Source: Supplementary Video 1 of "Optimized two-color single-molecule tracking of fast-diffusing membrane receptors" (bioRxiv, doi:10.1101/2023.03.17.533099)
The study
The authors examine how each part of a TIRF microscope setup, including the cover glass, affects signal-to-noise ratio and photobleaching when single membrane receptors labeled with small organic dyes are tracked in two colors in living cells.

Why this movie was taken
It is the raw two-color recording on standard D263M cover glass, to be set against a similar recording on custom N-PK51 glass. Living SK-N-BE(2) cells (human neuroblastoma) carry S6-tagged p75NTR receptors, labeled through Sfp synthase with a mixture of two dyes, one dye per tag. The two halves show the same area, recorded simultaneously on one camera: left, Atto 488 (488 nm excitation, green emission); right, Atto 565 (561 nm excitation, orange emission). Both are shown in gray. TIRF depth is about 100 nm. Stated acquisition: 250 frames, 40 ms exposure, 56 ms per frame, about 14 s in all; 0.16 µm per pixel (whole frame 50.88 × 37.76 µm).

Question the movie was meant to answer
How do single labeled p75NTR receptors appear and move in each of the two channels when imaged simultaneously on standard glass?

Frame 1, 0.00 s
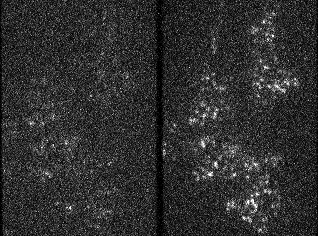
P75NTR, a neurotrophin receptor that crosses the plasma membrane once, is being watched on the lower surface of living neuroblastoma cells. In neurons it helps switch cells between survival, growth and death, depending on its ligands and co-receptors. It moves by lateral diffusion through the fluid bilayer, and other work shows it can slow or pause where it binds partners or meets membrane barriers. Sfp synthase joins one dye covalently to each S6 tag, so a labelled receptor carries either Atto 488 or Atto 565. Receptors that travel together in both channels would therefore suggest a shared complex. The recording tests whether both populations can be followed at once on standard glass.

At the start, Atto 565-labelled receptors lie as spots in irregular patches, probably where membrane sits within about 100 nm of the glass; the dark gaps may be raised membrane or cell-free glass. Spots vary in brightness, so the larger ones may be several receptors too close to resolve, or clusters. Atto 488 receptors are faint and sparse but fall in several matching patches, as expected for one shared membrane. Their scarcity need not mean fewer receptors, because weaker dye signal and glass background could hide them. Mobility cannot be judged from one frame.

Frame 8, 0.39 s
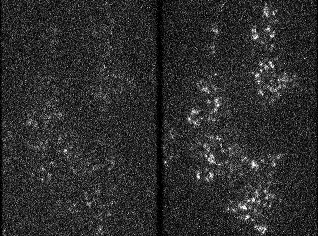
P75NTR is diffusing quickly within membrane patches that themselves hold still. Over 0.39 s most of the Atto 565-labelled receptors rearrange inside each patch, while the patch outlines and the dark gaps between them barely change. That contrast fits single proteins moving through a fluid bilayer, and it supports the idea that the patches are set by where membrane lies close to the glass. The spot pattern loses its likeness from one exposure to the next about as fast as receptors diffusing at roughly 0.6 µm²/s would make it. Such receptors typically spread about 1 µm in 0.39 s, enough to scramble crowded spots.

Several bright spots break up or re-form between exposures, so many are probably receptors passing close together rather than stable clusters. One bright site in the central patch recurs over several frames, perhaps a slower receptor or a succession of visitors.

Atto 488 receptors stay near the noise and their brightest spots do not last; movement, blinking or bleaching could each explain this. No convincing co-travelling pair is visible.

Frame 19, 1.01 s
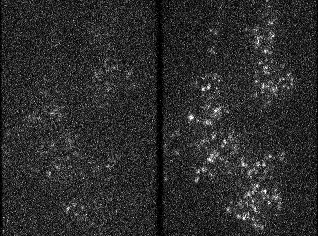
Most p75NTR keeps diffusing fast, but a minority appears to be held back. Atto 565-labelled receptors across the patches continue to rearrange from one exposure to the next, yet the bright site in the central patch stays within about 0.3 µm from 0.45 s through 0.90 s. A spot is still close by at 1.01 s. Two smaller sites just beneath it, about 2 µm apart, also persist to 0.90 s, then their pattern breaks up. Freely diffusing receptors at the rate seen here would typically move about 1.1 µm in half a second.

Transient binding, confinement or endocytic capture could hold receptors there; so could small adhesions that repeatedly bring passing receptors close to the glass. These frames cannot separate these.

In the upper-right area, the neck joining its two parts is thinly occupied until about 0.8 s, then fills with Atto 565 receptors, so the two parts are probably one membrane.

Atto 488 receptors remain near the noise, but signal recurs from 0.50 s beside the lowest patch, so that population may also include slow members. Atto 565 receptors lie nearby, but crowding makes that weak evidence for a shared complex.

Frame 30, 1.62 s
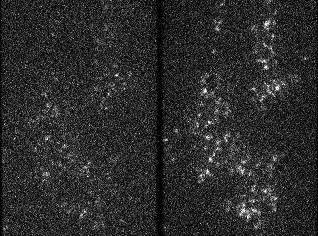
P75NTR keeps mixing within the same patches, but some sites now show what true immobility looks like, inside the cell areas as well as outside. In the dark area beside the upper-right patch, a flickering Atto 565 spot brightens at 1.12 s, is hard to see at 1.23 s, then recurs from 1.34 to 1.62 s in one place. It could be an anchored receptor, but lying outside the patches it could equally be dye stuck to the glass, blinking.

Several Atto 565 spots inside the cell areas are just as fixed, and steadier: two in the upper-right area, one in the lowest patch and one at the lower end of the thin strip above the central patch have held their places since 0.00 s. Moving receptors would have left such sites within a fraction of a second, so these are probably anchored receptors or dye beneath the cell.

Elsewhere spots turn over. The bright spot at the left edge of the central patch at 1.01 s gives way to dimmer, spread-out signal by 1.12 s, as expected if several receptors briefly overlapped. The patch's lower tip stays occupied while its spots change arrangement.

The Atto 488 signal beside the lowest patch does not stay fixed, which weakens the earlier suggestion of slow members.

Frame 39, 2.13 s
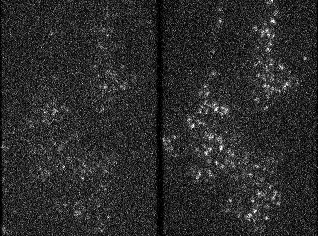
P75NTR is still mixing within the same patches, but one place on the left flank of the central patch holds receptor signal longer than its surroundings. Atto 565 signal there stays compact from 1.79 to 2.02 s while nearby spots rearrange, then splits into separate spots by 2.13 s. Brief confinement or binding would do this, but so would successive visitors to membrane held close to the glass.

Receptors in the lowest patch form an arc around a darker centre at 1.90 s that loosens by 2.02 s, more likely a chance arrangement than a lasting structure. In the upper-right area, receptors still fill the neck between its two parts, as they have since about 0.9 s, which supports continuous membrane there.

The isolated spot outside the patches fades near 1.90 s and returns at the same place, favouring a blinking, fixed dye or anchored receptor over a diffusing one.

Atto 488 receptors remain too faint to link reliably by eye between exposures, so co-travel remains untested. Total Atto 565 signal from the cell areas has fallen by roughly a tenth since the start, probably early bleaching, while Atto 488 signal is steady.

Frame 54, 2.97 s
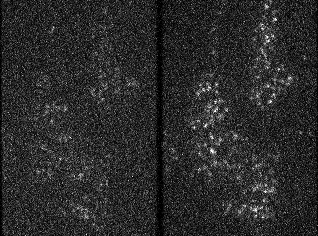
P75NTR continues to mix within the same membrane patches, but receptors gather repeatedly at a few places. In the lower half of the central patch, Atto 565 receptors outline a loose ring about 3 µm wide at 2.41 s, draw into a tighter group by 2.80 s, and leave mainly one bright spot by 2.97 s. A ring that size is too large for a single protein complex; chance crowding or uneven membrane height is likelier. Just beside it, a compact signal stays within about 0.5 µm from 2.41 s, perhaps a slower receptor or successive visitors.

At the outer corner of the upper-right patch, both dyes recur from 2.41 s onward. That suggests membrane visited by both populations, not proof of a shared complex.

The small patch left of the central one dims after 2.24 s; receptor exit, bleaching or membrane lifting could explain this. The isolated spot outside the patches weakens without moving, consistent with a fixed source.

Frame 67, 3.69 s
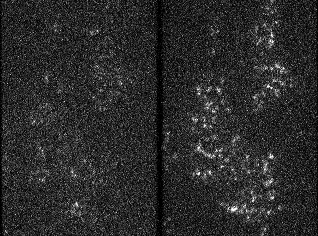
P75NTR keeps spreading and regrouping, but one place still holds receptor signal longer than simple diffusion would. The compact Atto 565 signal beside the lower central patch recurs within about 0.5 µm through 3.69 s, now more than a second after it was noted. It weakens around 3.19 to 3.36 s and brightens again by 3.47 s, which fits successive receptors visiting a favoured site better than one steadily held receptor, although blinking could contribute.

Nearby receptors form a small ring at 3.19 s, break up, and line an arc by 3.69 s. Such quick changes support chance crowding over a stable assembly. Receptors reappear in the small patch left of the central one, so bleaching alone does not explain its earlier dimming.

Along the lowest patch's bottom edge, Atto 565 receptors recur, perhaps because membrane lies close to the glass there. Atto 488 signal also recurs near its left end, but individual receptors cannot be paired.

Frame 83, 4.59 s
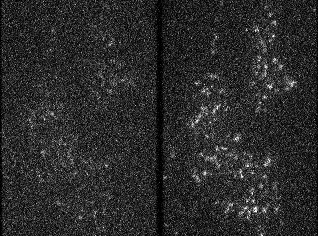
P75NTR is still diffusing within stable membrane areas, but the membrane's shape sets where receptors show up. Above the central patch, Atto 565-labelled receptors recur along a strip at least 4 µm long and scarcely wider than one spot, a track already faintly occupied at 0.00 s. Repeated occupancy of so narrow a track suggests a thin process or fold touching the glass. A spot at its lower end stays in one place throughout, so that end may be anchored, or carry an anchored receptor.

The central patch also looks divided. Over the last few seconds receptors have largely avoided narrow slits about 1 µm wide that cut it into islands, its lower tip being the smallest. Membrane is probably lifted there, or the islands belong to separate contacts.

On the central patch's left flank, receptors curve around a darker centre at 4.14 s, then line up by 4.59 s. That could be an edge or ridge, though chance alignment is as likely in one exposure.

The arc of 3.69 s is gone by 3.86 s, confirming it was transient. At the lowest patch's left end, Atto 488 signal remains until 3.86 s and fades by 3.97 s while Atto 565 receptors persist, which gives no support for lasting co-travel.

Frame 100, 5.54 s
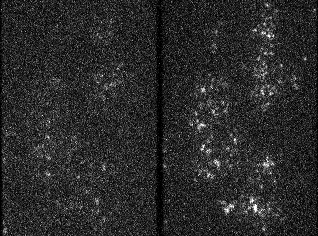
P75NTR keeps mixing within the same membrane areas, but receptor signal at the small island forming the central patch's lower tip again holds its place, as it did in the first second. A compact Atto 565 spot there stays within about 0.5 µm from 4.76 to 5.37 s and weakens by 5.54 s, whereas a freely diffusing receptor would typically move about 1.2 µm. Atto 488 signal recurs at the same position, more often than elsewhere in the cells, so both populations use this site. Binding, local trapping or capture in an endocytic pit could hold them; changing brightness also allows overlapping visitors. A neighbouring spot about 2 µm away lasts only until 5.04 s, suggesting shorter holding or bleaching.

The left-flank line seen at 4.59 s disperses by 4.76 s, favouring chance alignment over a ridge. In the narrow strip above the patch, Atto 565 receptors recur, with faint Atto 488 signal at matching positions around 4.76 and 5.21 s. This supports a thin process visited by both populations, without showing paired receptors.

Outside the upper-right patch, the isolated spot reappears at 5.21 and 5.54 s in the same place, consistent with a fixed, blinking dye.

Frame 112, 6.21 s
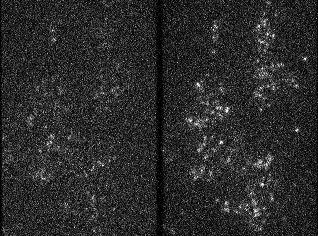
P75NTR refills the upper part of the lowest membrane, a stretch about 3 µm wide that had briefly thinned out. Only weak Atto 565 signal lay there at 5.54 s, about half its usual level. Several spots appear by 5.77 s, and receptors stay spread across it from 5.88 to 6.21 s. This stretch was well populated from the first frames, so it is not a true gap; the dip and recovery look like chance variation in where mobile receptors lie. At about 0.6 µm²/s, receptors typically cover about 0.7 µm in 0.2 s, and others were already nearby. A small change in membrane height could add to it, but is not needed.

Meanwhile, the bright groups in the lowest patch loosen into separate spots by 5.88 s, though signal persists at a few fixed places within them. Crowding around held receptors would look like this.

In the narrow strip above the central patch, Atto 565 receptors recur throughout, and Atto 488 spots lie at matching positions at 6.21 s. This strengthens the case for shared membrane there, not for paired receptors. A second isolated spot switches on in cell-free surroundings, faint at 6.10 s and bright by 6.21 s; it is probably dye on the glass.

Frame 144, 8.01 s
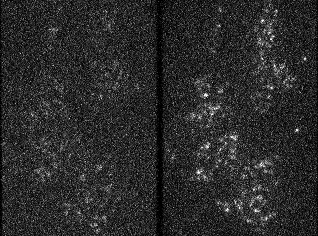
P75NTR keeps mixing within the same membrane areas, including the upper part of the lowest membrane, where Atto 565 receptors stay spread, most clearly at 6.83 s and more thinly by 8.01 s. The level rises and falls without the area emptying, as expected for mobile receptors on one continuous surface.

The central patch's lower tip again holds signal. It dims at 6.49 s, carries a compact group within about 0.6 µm from 6.83 to 7.39 s, and is looser by 7.73 s. This recurrence fits a favoured site revisited by receptors, through trapping or closer contact with the glass, better than one continuously anchored receptor. By contrast, at the lowest patch's bottom edge, a spot becomes established from about 7.3 s and then keeps its place to 8.01 s, where little signal lay at 6.6 s. A receptor arriving and being caught would do this; so would a dye switching on. A ring about 2.5 µm wide in the lowest patch at 8.01 s is absent at 7.73 s, so chance crowding is likely.

The first isolated spot fades near 6.5 s and returns in place, supporting a fixed, blinking dye; the second dips but stays lit. Atto 565 receptors thin out in the narrow strip but stay abundant elsewhere, so bleaching remains modest. Atto 488 receptors still cannot be paired by eye.

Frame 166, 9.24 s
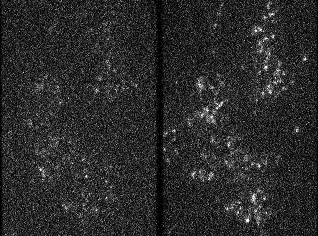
P75NTR keeps mixing within the same membrane areas, and it returns to the membrane at the left border of the Atto 565 view, the small patch left of the central one, sparsely occupied for some seconds. Receptors there are faint until a compact spot at 8.40 s, are weak again by 8.62 s, and form several spots along about 5 µm by 9.24 s. Receptors visited this patch from the first seconds, so it is probably the edge of a neighbouring cell or process; its long dimming and return could reflect few visitors or membrane moving slightly away from the glass.

At the central patch's lower tip, compact Atto 565 signal weakens after 8.01 s and reappears as a row about 3 µm wide by 9.24 s, fitting turnover rather than held receptors. Atto 488 signal also recurs there, and stands out at 8.85 s when Atto 565 signal is weak. Both populations therefore probably use this membrane without evident co-travel.

In the upper-right patch, receptors string into a narrow chain by 8.85 s that soon rearranges, suggesting continuous membrane rather than a fixed track. The spot at the lowest patch's bottom edge keeps recurring in place and is brighter by 9.24 s. Atto 565 receptors remain abundant.

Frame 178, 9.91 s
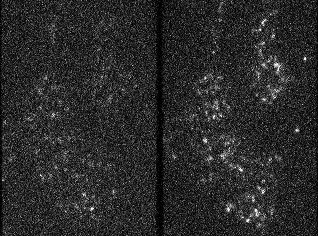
P75NTR keeps diffusing within the same membrane areas, and the thin process above the central patch again shows its full length. Its Atto 565 receptors are scarce from 9.35 to 9.69 s, apart from the fixed spot at its lower end, then by 9.91 s lie in a broken line about 8 µm long. The line stops at that spot, about 3 µm short of the patch. Faint Atto 488 signal falls along part of this track, so both populations probably share it, still without identifiable pairs. Whether receptors entered or the process settled closer to the glass cannot be told.

At the central patch's lower tip, the Atto 565 row becomes separate spots by 9.35 s and is faint by 9.91 s, as rapid exchange predicts. A compact group at the lowest patch's left corner recurs within about 0.5 µm from 9.57 to 9.91 s. That corner has carried signal in most exposures for several seconds, so it looks like a preferred site rather than a passing group.

The two isolated spots hold position throughout, a useful immobile reference. Atto 565 receptors show no further clear loss.

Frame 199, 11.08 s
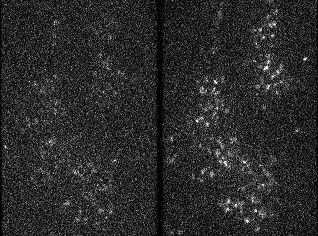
P75NTR keeps mixing freely across the lower membrane, while the lowest patch's left corner goes on holding or attracting receptors. Atto 565 signal there recurs within about 0.5 µm of its 9.91 s position, is very bright at 10.52 s, and loosens by 10.69 s. Counting from 9.57 s alone, that is about a second, in which a freely diffusing receptor would typically move about 1.5 µm. The signal is also present before and again by 11.08 s. Trapping fits, although the brightening suggests extra visitors joined. In the central patch, another compact signal recurs from 10.30 to 10.86 s and is lost by 11.08 s, compatible with short holding or turnover.

Receptors again populate the upper part of the lowest membrane at 10.30 s and span it diagonally at 11.08 s, as expected for continuous membrane. Those in the thin process dwindle to faint signal, except at its lower end, where the fixed spot remains.

Atto 488 receptors recur in the lowest patch, but their brightest spots do not persist, so shared complexes remain untested.

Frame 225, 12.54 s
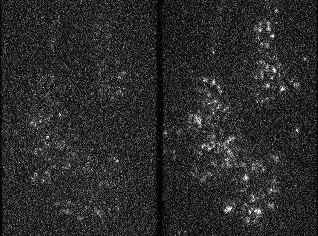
P75NTR keeps mixing across the connected lower membrane, while its left-corner site in the lowest patch proves durable. Atto 565 signal recurs there within about 0.5 µm through 12.54 s, as it has in most exposures for many seconds, although it breaks into separate spots at 11.59 s and then becomes compact again. Repeated visits, through transient binding, trapping or close membrane-glass contact, fit better than one held receptor. Sharper fixed spots elsewhere in the lowest patch and in the upper-right area stay lit in place, as a receptor anchored for seconds would.

Receptors in the lower central patch outline a loose ring about 4 µm wide at 11.31 s that breaks up by 11.59 s, again suggesting chance crowding. At the left corner of the island above, a group then stays within about 0.5 µm from 12.04 to 12.54 s while changing shape, so several receptors probably share that site. Faint Atto 488 signal lies nearby at 12.54 s, consistent with shared membrane but not pairing.

From 11.81 s, receptors repeatedly occupy the upper-right patch's outer corner. Atto 565 density shows no obvious further loss.

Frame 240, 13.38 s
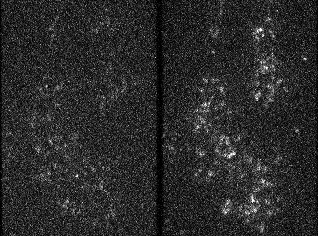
P75NTR keeps mixing within the same membrane areas, and the thin process above the central patch is visibly occupied again. Its Atto 565 receptors form a faint line from 12.65 s, then vary between a line and separate spots. At 13.38 s, weak Atto 488 signal lies at matching positions, further supporting shared membrane but not pairing. At the process's lower end, an Atto 565 spot flickers but keeps one position, as it has since the start, so it is probably an anchored receptor or dye on the glass.

The group at the left corner of the central patch's middle island holds until about 12.99 s, then spreads and dims by 13.38 s, as expected for several receptors dispersing after brief crowding or trapping. In the island just below, a bright site recurs within about 0.7 µm from 12.82 s, settles to within about 0.2 µm from 13.10 s, and joins a small ring at 13.38 s. A freely diffusing receptor would typically have moved about 0.8 µm in those last 0.28 s, so brief holding is likely. The lowest patch's left corner remains occupied while its spots change form, again favouring turnover. Atto 565 receptors remain abundant.

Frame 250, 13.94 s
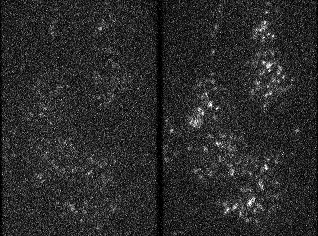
P75NTR ends the recording still mixing within the same membrane areas, with some sites that hold or re-collect receptors. The left corner of the central patch's middle island, spread and dim at 13.38 s, regains compact Atto 565 signal by 13.49 s and stays occupied within about 0.7 µm to 13.94 s while its form changes, favouring fresh visitors over one anchored receptor.

In the island just below, the bright site stays within about 0.3 µm from 13.38 to about 13.7 s, then is lost by 13.94 s. Counted from 13.10 s it has held for about 0.6 s, when free receptors would typically move about 1.2 µm, so brief holding is likely, though crowding still allows turnover. The rings around it form and vanish, as chance arrangements would.

At the lowest patch's left corner, Atto 488 signal recurs alongside Atto 565, so both populations probably use this favoured site. Several sharper Atto 565 spots in the cell areas end the recording where they began. Over 14 s, Atto 565 receptors lose roughly a tenth of their signal, nearly all in the first 2 s, but Atto 488 receptors are too faint here to follow reliably by eye, leaving co-travel unresolved.

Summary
P75NTR receptors diffuse sideways through the lower plasma membrane of living neuroblastoma cells, in areas probably lying within about 100 nm of the glass. Over 14 s those areas keep their outlines, and both dyes mark the same ones: an upper-right area, a lower membrane, a thin process, a patch at the left border, and a central patch cut by steady slits about 1 µm wide into islands. Inside them, most Atto 565-labelled receptors rearrange within fractions of a second, at about 0.6 µm²/s, with a slower or confined minority. Local thinning, such as in the lower membrane at 5.54 s, refills by 5.77 s; that stretch was populated from the start, so this is probably chance redistribution on one continuous surface. Rings and arcs, such as those at 2.41 and 8.01 s, soon vanish, as chance crowding would. Against this traffic, several Atto 565 spots stay in one place throughout, and broader sites, such as the lowest patch's left corner, keep collecting receptors. Atto 565 signal falls by about a tenth, mostly in the first 2 s; Atto 488 signal stays steady but close to the noise.

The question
The movie answers this in large part for Atto 565. On standard glass, Atto 565-labelled p75NTR appears as distinct but often crowded spots that rearrange between nearby exposures (2.13, 5.54 and 9.91 s), with apparent holding at some sites. Atto 488-labelled p75NTR appears as faint, short-lived signal in matching areas (2.13 and 9.91 s), too weak to link by eye, although the authors' companion tracking videos of this recording reconstruct paths in both channels. Atto 488 fluctuations fade with time at a similar rate, suggesting similar movement. The two channels' fluctuations share a weak correlation with no shift in space or time. This is not good evidence for co-travel, because Atto 488 spots outside the cells have a faint Atto 565-channel counterpart as strong as those inside, as spectral leakage would give. The movie alone cannot separate the glass's contribution from dye brightness or labelling, nor show whether N-PK51 performs better.

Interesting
First, some Atto 565 spots within the cell areas hold their places for all 14 s, including two in the upper-right area (0.00 to 13.94 s), while others appear later and stay, as at the lowest patch's bottom edge from about 7.3 s. Such spots are roughly ten times denser in cell areas than outside, which favours anchored receptors over dye scattered evenly on the glass, though dye trapped beneath cells is possible. Confidence in the fixed positions is high, in the cause low. An adhesion or clathrin marker, and labelling without Sfp, would separate these.

Second, the small island at the central patch's lower tip collects both dyes at the same place (0.78, 4.76 to 5.37 and 6.83 to 7.39 s for Atto 565; in most exposures for Atto 488). It could be a trap, an endocytic pit or membrane closer to the glass. Bright Atto 565 moments do not coincide with Atto 488 ones, so shared use is likelier than a shared complex. A membrane dye and sparser labelling would test this.

Third, receptors occupy a narrow track at least 8 µm long (9.91 s), probably a thin process, ending in a fixed spot about 3 µm short of the central patch. Confidence is moderate. A membrane or actin marker would show whether the process moves vertically or receptors simply enter and leave.

